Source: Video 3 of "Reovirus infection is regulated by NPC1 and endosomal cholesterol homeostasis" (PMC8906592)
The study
The authors ask whether NPC1, a cholesterol transporter in the membrane of late endosomes and lysosomes, plays a part in infection by mammalian reovirus, a nonenveloped virus. They compare human brain microvascular endothelial cells (HBMECs) that are wild-type, lack NPC1 (KO), or lack it and have had it put back (KO+).

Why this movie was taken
It shows the KO+ cells, in a set of three matching movies (wild-type, KO, KO+). Cells were given Alexa 647-labelled reovirus virions (cyan), 10,000 particles per cell, at 4°C for 45 min to synchronize infection; the inoculum was then replaced with fresh medium and imaging started. Live fluorescence (cyan) is overlaid on brightfield (grey), 63X objective, one panel. No cell structure is stained. The caption says one image every ~25 s for 36 min; the printed clock runs from 0 to 36 min 52 s over 68 frames (about 33 s per frame on average). Scale bar 10 µm.

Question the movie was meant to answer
Where is the labelled virus relative to the cells, and does its distribution change over time, and if so how and when?

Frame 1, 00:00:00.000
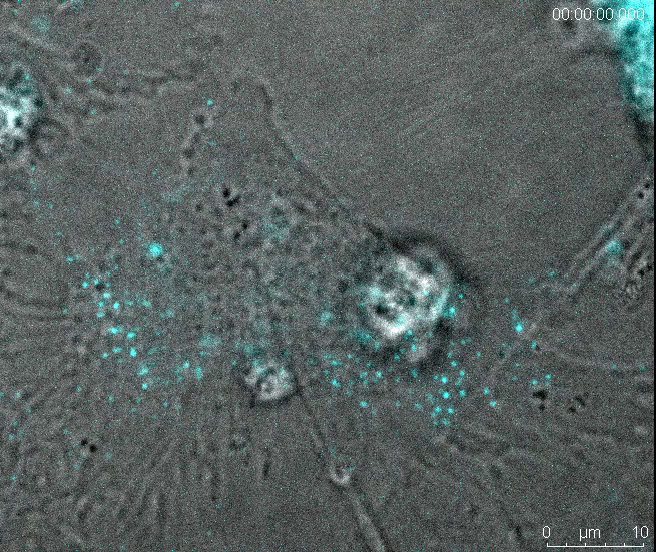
These are spread human brain endothelial cells with NPC1 restored, just released from the cold with labelled reovirus bound. In earlier work, reovirus binds sialic acid and JAM-A, is taken up largely by clathrin-mediated endocytosis with β1 integrin, and travels through early to late endosomes. There, cathepsins strip its outer capsid so that the core can cross the membrane into the cytosol. NPC1 exports cholesterol from those late compartments, so the wild-type, KO and KO+ comparison asks whether that function affects the virus's passage. Chilling allows binding but largely blocks endocytosis, so warming should start entry in near synchrony.

At time zero the virus is scattered, fitting a mostly surface-bound population. Discrete puncta lie on both flanks of the thin central cell, many beneath and beside the rounded, refractile body, while the granular cytoplasm between holds few sharp ones and some hazy, probably out-of-focus signal. Virions are about 85 nm across, so a spot could be one particle or a cluster. The cell at the upper right edge is intensely labelled throughout, perhaps because it is rounded or dying. Without a membrane or endosome marker, surface and internalized virus cannot be separated, and cell borders are uncertain where neighbours overlap.

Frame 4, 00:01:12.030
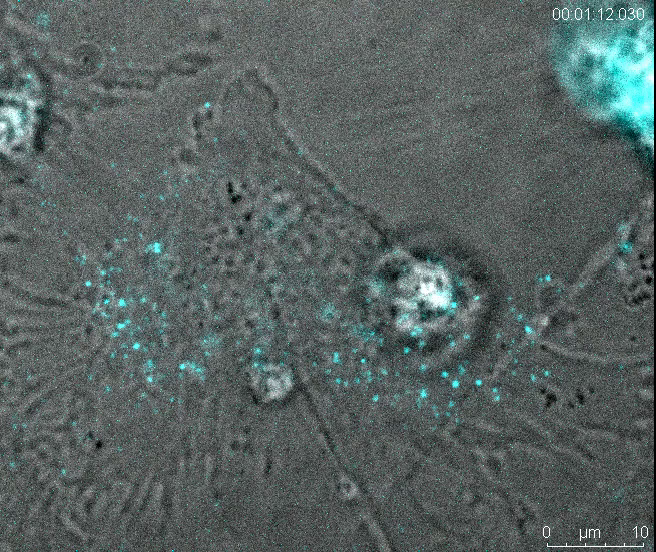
The virus on the central cell has barely redistributed in the first minute or so of warming. Puncta still occupy the same two flanks and the granular centre still has few sharp ones, although individual spots shift by roughly a micron and the group beneath the rounded body becomes somewhat looser. Jiggling of particles on mobile membrane, early endocytosis and slight focus change could each produce this, and spots cannot be reliably matched between frames. There is no sign yet of directed transport inward, as expected if most virus is still on or just beneath the plasma membrane.

The intensely labelled neighbour pushes out a smooth bulge several microns wide within about 25 seconds; its pale leading rim then takes on diffuse signal. That speed and shape suggest a bleb, in which pressure drives cytoplasm into membrane detached from the cortex. Blebbing fits a stressed or dying cell but does not prove it, so its signal should not be read as normal viral entry.

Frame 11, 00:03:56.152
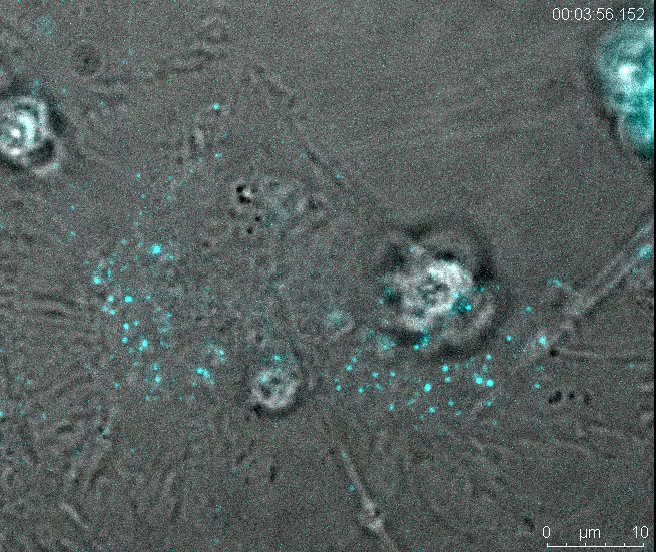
Four minutes after warming, most virus on the central cell still lies at its two flanks, with no net movement toward the granular centre. Many left-flank puncta shift about a micron, but dark granules in the same cell move similarly, so drift of the field or the cell body may explain much of this, including some shifts noted earlier. Endocytosis could have begun without showing, since a vesicle just beneath the membrane looks the same here as a surface particle. Many puncta look crisper while the granules fade, so a focus change could explain the apparent sharpening.

The intensely labelled neighbour withdraws several microns out of view, well beyond the drift, as rounded protrusions change along its edge. The central rounded body also forms clear, changing lobes, consistent with cycles of cortical detachment and actomyosin retraction. Blebbing is therefore probably not unique to the heavily labelled cell. Puncta beside the rounded body could be on it or on the cell beneath.

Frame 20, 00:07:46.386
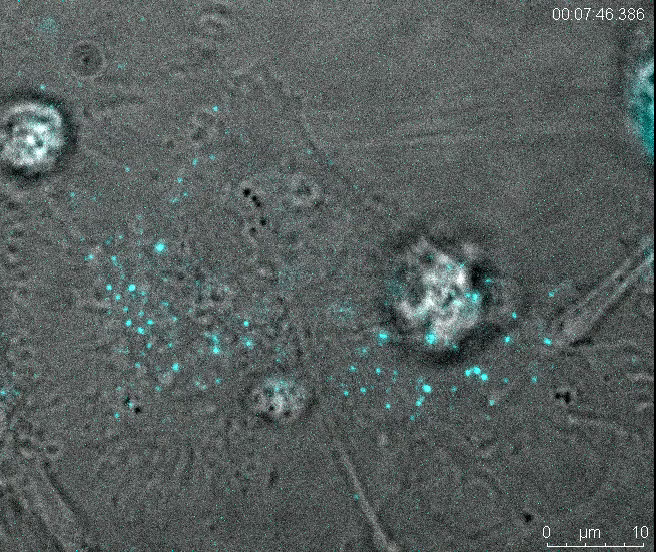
A minority of the virus on the central cell now lies nearer the granular centre, the first hint of inward movement, though most still occupies the flanks. From about 5:30, sharp puncta appear several microns inside the left-flank group and persist to 7:46, while a bright spot at the flank's upper end moves less than a micron, so whole-cell drift does not readily explain them. Endosomes carried by dynein along microtubules could do this, as could spots entering focus; continuous tracks are not visible. The thin lamella outside the left flank also flows toward the cell body, by about 2 µm since 3:56, probably by actin-driven retrograde flow. Flank puncta follow by only about half a micron, so this flow may carry some surface virus but does not explain the inner puncta well.

On the right flank, spots look fewer and some are brighter, perhaps from clustering or endosome fusion, though focus could contribute.

The central rounded body loses its broad lobes by about 7:20, and its left counterpart becomes smoother, suggesting bleb retraction. The heavily labelled neighbour withdraws further after one more bulge near 4:43. The nearby process also pulls back its tip by about 2 µm, so surrounding cells are remodelling as virus moves.

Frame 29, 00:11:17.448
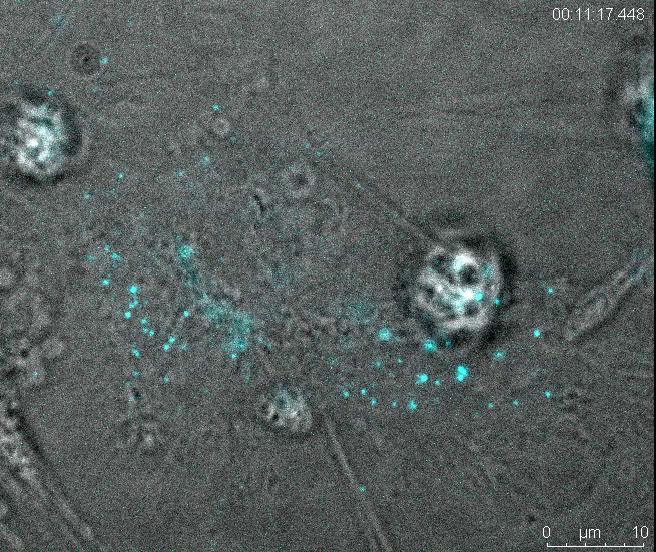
Labelled virus is now gathering deep in the left half of the central cell, beside the smooth region that may be its nucleus. The scattered inner spots begin to blur into patches from about 8:10, and by 11:17 they form a hazy band roughly 10 µm long, while sharp puncta in the left flank become fewer. The brightest left-flank spot, nearly still until 10:54, is gone from its place 24 s later, and a softer spot of similar size lies about 3 µm inward at the end of the band. If it is the same object, a long wait ended in one quick hop. This strengthens the case for inward transport, probably in endosomes carried by dynein toward a juxtanuclear pool of late compartments. The haze fits virus crowded into a thicker part of the cell, above or below focus. Refocusing could exaggerate it, but the remaining flank puncta stay sharp. Without an endosome marker, the compartment and any uncoating remain unknown.

The right flank lags: most of its virus stays peripheral, although three neighbouring puncta draw together into one bright, lobed spot, suggesting clustering or vesicle fusion.

The rounded body resumes blebbing between about 8:56 and 10:30, then becomes compact again, so its earlier quiet was only a pause.

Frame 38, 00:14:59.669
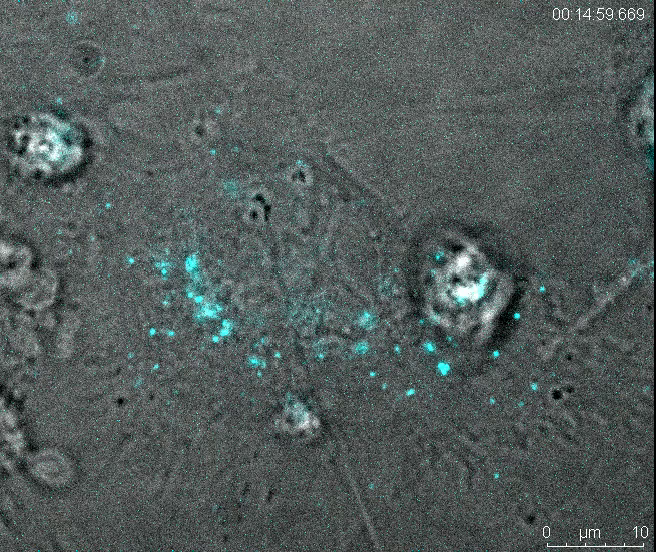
The virus is now concentrating around the smooth, probably nuclear, region, and the right flank has begun to catch up. Its virus stays mostly peripheral until about 13:47. By 14:12 several puncta sit together as a small group in the outer row, and by 14:36 a similar bright cluster lies about 5 µm further inward, while the lobed spot nearby has barely moved, so whole-cell drift is an inadequate explanation. If it is the same group, it moved at about 0.2 µm/s, compatible with endosomes making dynein-driven runs along microtubules, although spot identity is uncertain.

On the left, the haze resolves into a lumpy band from about 12:51 as outer puncta dwindle. Accumulation in clustered or fusing endosomes fits. Its brightening cannot be read as more virus: at 13:47 virus signal on every cell and noise in empty areas step up together by about 30%, so the recording or display setting changed. The shift in position does not depend on that step. Fainter patches between the flanks suggest a juxtanuclear arc; neither NPC1-positive compartments nor uncoating can be identified.

The rounded body extends broad lobes again at 12:04 and 13:47, so blebbing continues.

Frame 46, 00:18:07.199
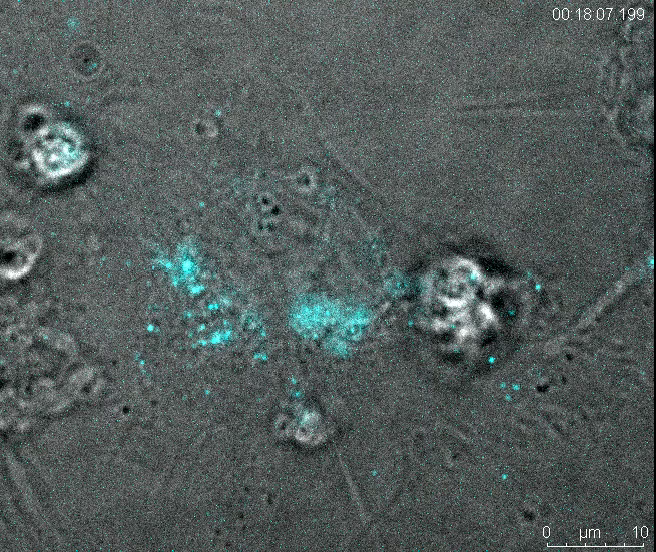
The right flank is now delivering its virus in bulk to a pool beside the presumed nucleus. Its outer puncta largely disappear by 16:09, while a patch further in fills and brightens to about 8-9 µm wide. The lobed cluster stays outside, almost still, through 17:20. At 17:43 that position is empty and a similarly bright, softer cluster sits about 7 µm inward at the patch edge. If it is the same object, it moved at 0.3 µm/s or more, well within known dynein speeds. A long wait followed by a fast run fits endosomes engaging microtubule transport after a peripheral stage; in a study of a fish reovirus, particles moved slowly with actin at the periphery and faster along microtubules further in (PMC6256031).

By 18:07 the cluster is no longer distinct, and the patch gains at least as much signal as the cluster's site loses. Merging with the pool is therefore more likely than simple loss from focus, though arrival of other carriers or refocusing could add to the gain. The haze may be crowded vesicles at another height; it is not evidence of uncoating or cytosolic release.

The left band persists as clusters and puncta, separate from this patch, so the suggested arc is presently two pools.

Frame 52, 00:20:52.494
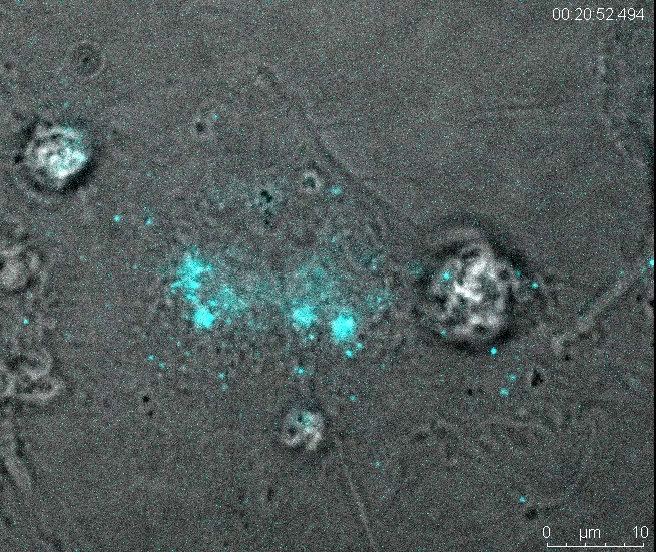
The virus is now coalescing within the two inner pools, so delivery from the periphery is giving way to clustering near the presumed nucleus. On the left, scattered puncta draw into a nearly continuous band by 19:41. On the right, the broad patch turns lumpy from about 19:17, then by 20:52 resolves into two compact masses, each roughly 2-3 µm across and about 4 µm apart, with haze behind them. Late endosomes commonly cluster, tether and fuse around the microtubule-organizing centre, so this could be virus-laden endosomes packing together; clustering and true fusion look alike here. The final sharpening is partly suspect, because the cell's edge also becomes crisper after 20:04, suggesting refocusing.

Faint signal now bridges the pools, reviving the juxtanuclear arc that had looked like two separate pools. A few puncta beyond the rounded body shift only about a micron, so this gathering is not whole-field drift; those particles may be uninternalized or on another cell.

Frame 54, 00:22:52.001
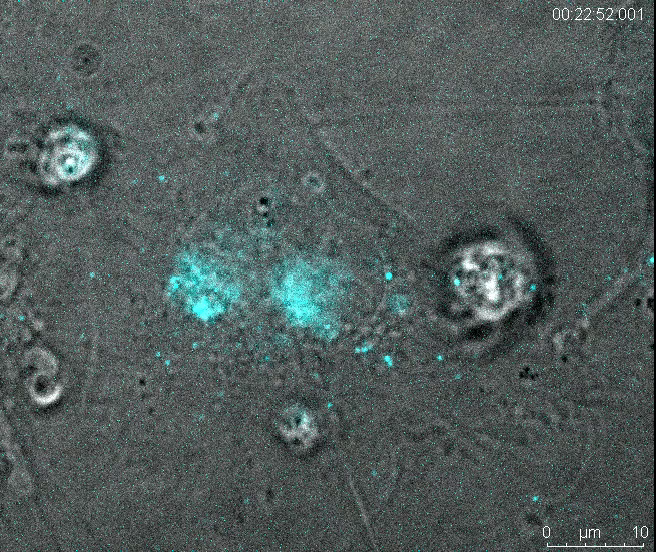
The virus keeps concentrating near the presumed nucleus, but its two inner pools are reorganizing rather than condensing steadily. By 21:52 the two compact masses on the right have loosened into a C-shaped patch, and by 22:52 the patch has filled in to a single hazy domain about 7-9 µm across. The left band also fills out to a similar width, keeping its bright spot at the lower edge. Clusters of separate endosomes, moving back and forth on microtubules, could spread this way; stable fusion into large compartments now looks less likely. The haze could partly be refocusing, although new peripheral puncta are sharp.

The faint bridge has not strengthened and a gap of several microns remains, so my revived arc reading looks premature.

Delivery is not finished: a few bright puncta now lie between the right pool and the rounded body, possibly late-arriving carriers, surface virus, or particles newly in focus. The rounded body keeps changing lobes, so its blebbing continues.

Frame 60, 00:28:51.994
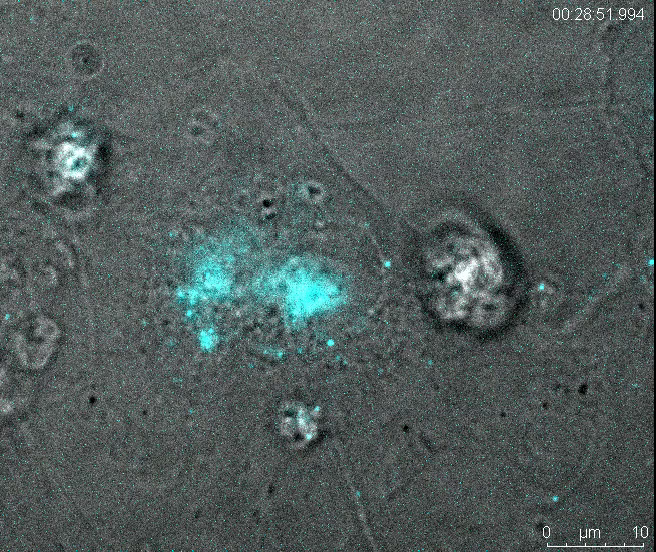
The cell now holds most of its virus beside the presumed nucleus, while smaller groups still move around the pools. The right pool tightens into a dense core about 5-6 µm wide, consistent with endosomes packing near the microtubule-organizing centre, although focus could contribute. Puncta between it and the rounded body shift several microns inward by 24:52, then linger at its lower margin, supporting late-arriving carriers for some of them; another bright spot stays at the cell edge.

The left pool is less settled. Between 23:52 and 24:52 its bright lower spot disappears as a cluster of puncta appears about 5 µm outside it. By 28:52 those outer puncta are gone and a compact cluster sits nearer the pool. Kinesin-driven outward and dynein-driven return movement would fit, as would fresh arrivals or focus change; one-minute gaps prevent certain matching.

Haze between the pools does not establish that they have joined, nor that cores have escaped. The rounded body keeps blebbing.

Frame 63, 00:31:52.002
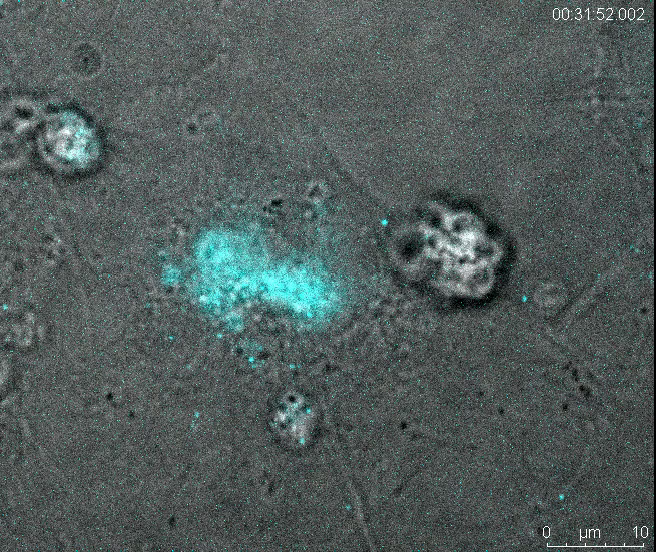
The cell now links its two virus pools into one curved, continuous band about 17 µm long, probably as virus-laden endosomes spread and mix. At 29:51 the right core is still compact and distinct. By 30:51 lumpy signal fills the gap, and by 31:52 the right core has elongated while the pools' centres have drawn closer. Other structures do not share one displacement, so field drift is a poor explanation, although out-of-focus light could exaggerate the bridge.

The bridge crosses the smooth area that the virus had earlier skirted, so in projection it now covers part of the presumed nucleus. Carriers may lie above or below the nucleus, the nucleus may have shifted, or that area may never have been nuclear; with no DNA stain this cannot be settled. It does not show virus inside a nucleus, and the label does not reveal uncoating or core release.

The bright clusters below the pools shift a few microns sideways by 29:51. Most are gone or reduced to small puncta by 31:52, as is the bright spot below the right pool. They could have joined the band, dispersed or left focus.

The rounded body extends a new lobe toward the central cell, so it is still blebbing.

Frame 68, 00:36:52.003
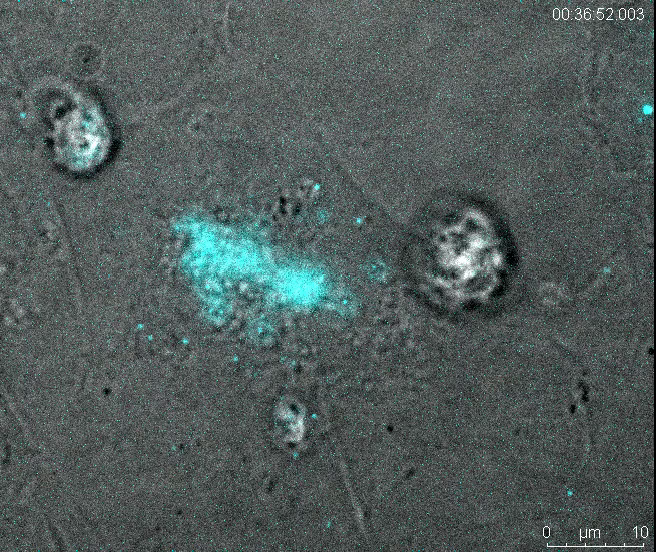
The virus is now held in a persistent central band, which keeps reshaping without returning to the flanks. The right portion stretches outward at 32:52, packs into a round core by 33:52, then spreads and tightens again by 36:52. Lumpy signal keeps the two former pools joined, so the link outlasts one frame, although they remain distinguishable. Clustered endosomes pulled both ways along microtubules, with tethering or fusion, would explain this. Small changes in height probably add to it. Cytoplasmic granules, which had bordered the smooth region, now spread across its lower left part with the virus, so the band overlaps the presumed nucleus in projection; perinuclear is safer than beside it.

The delivery phase looks largely over, but isolated puncta remain outside the band, and a faint ring-like group about 2 µm across appears in the last frame only, too briefly to call an enlarged endosome. A bright spot on the rounded body from 33:52 to 35:52 is gone by the end, while that body keeps blebbing.

With NPC1 restored, virus thus moved from periphery to perinuclear region, mostly between about 8 and 21 minutes. In the matching KO movie virus also gathers against the nucleus within 36 min, so this gathering alone does not reveal a need for NPC1; the label cannot reveal cores reaching the cytosol.

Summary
Reovirus binds the cell surface in the cold and, in earlier work, enters by endocytosis after warming and reaches late endosomes, where proteases strip its outer capsid (PMC8942271). NPC1 exports cholesterol from late endosomes and lysosomes. Here, one central KO+ cell carried most of its sharp viral puncta on two flanks at 0 min, with no net redistribution beyond field drift through about 4 min. From about 5:30 a minority appeared further inward on the left, and by 11:17 a hazy band had formed there. The right flank followed between about 14:12 and 18:07: one cluster apparently moved about 5 µm within 25 s, and another waited until 17:20, then moved about 7 µm and probably merged with an inner patch. By 21 min most virus lay in two pools around the presumed nucleus. These loosened and tightened, joined by about 31 min, and stayed as one reshaping band to 36:52. Endosomes carried by dynein and clustering near the microtubule-organizing centre would explain this, but neither endosomes nor microtubules were labelled. Nearby rounded bodies kept blebbing.

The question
The virus starts scattered over the cell's periphery and becomes concentrated in its interior, probably around the nucleus. Compare 0:00 and 7:46 (mostly peripheral), 18:07 and 22:52 (two inner pools) and 36:52 (one band, few outer puncta). The share of the cell's virus signal within 3 µm of the final band is about a third at 7:46, half at 11:17, four fifths at 18:07 and nine tenths at the end, so most of the shift falls between about 8 and 21 min. Brightness is a poor guide, because the whole image steps up by about 30% at 13:47 and rises again around 21-23 min. The movie answers clearly that distribution changes and roughly when, for this one cell. It answers only partly where the virus is: internalization and compartment are inferred, and the final band overlies part of the presumed nucleus without any nuclear stain. It cannot show uncoating or core release. In the matching movies, virus in the KO cell also gathers against its nucleus, on a similar schedule, whereas in the wild-type cell much stays at the rim until after about 32 min. Both those cells visibly contract. With one cell each, arrival near the nucleus does not by itself reveal a need for NPC1.

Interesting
1. The two flanks deliver their virus several minutes apart despite synchronized binding, and some clusters wait for minutes before moving fast. Local differences in endocytosis or microtubule access could set the delay. I am fairly sure of the lag in this cell, unsure of its cause or generality. Test: track virus in many cells with labelled microtubules and Rab5, adding an acid wash or quencher to time uptake.

2. The pools loosen, tighten and then join across an area that had looked smooth and virus-poor (20:52 to 36:52). This could reflect opposing dynein and kinesin pulls on clustered endosomes, with or without fusion, above or below the nucleus. I am confident of the joining, moderately confident of the reshaping, since focus contributes. Test: fast 3D imaging with a DNA stain and Rab7 or LAMP1, plus motor inhibition and content-mixing assays.

3. One neighbour is intensely labelled while it blebs and withdraws, until it has almost left view by about 10 min. It may be dying and permeable to virus or free dye, may be autofluorescent, or may bind unusually much virus. I am sure of the signal, unsure of the meaning. Test: a viability dye, annexin V, and free-dye and no-virus controls.

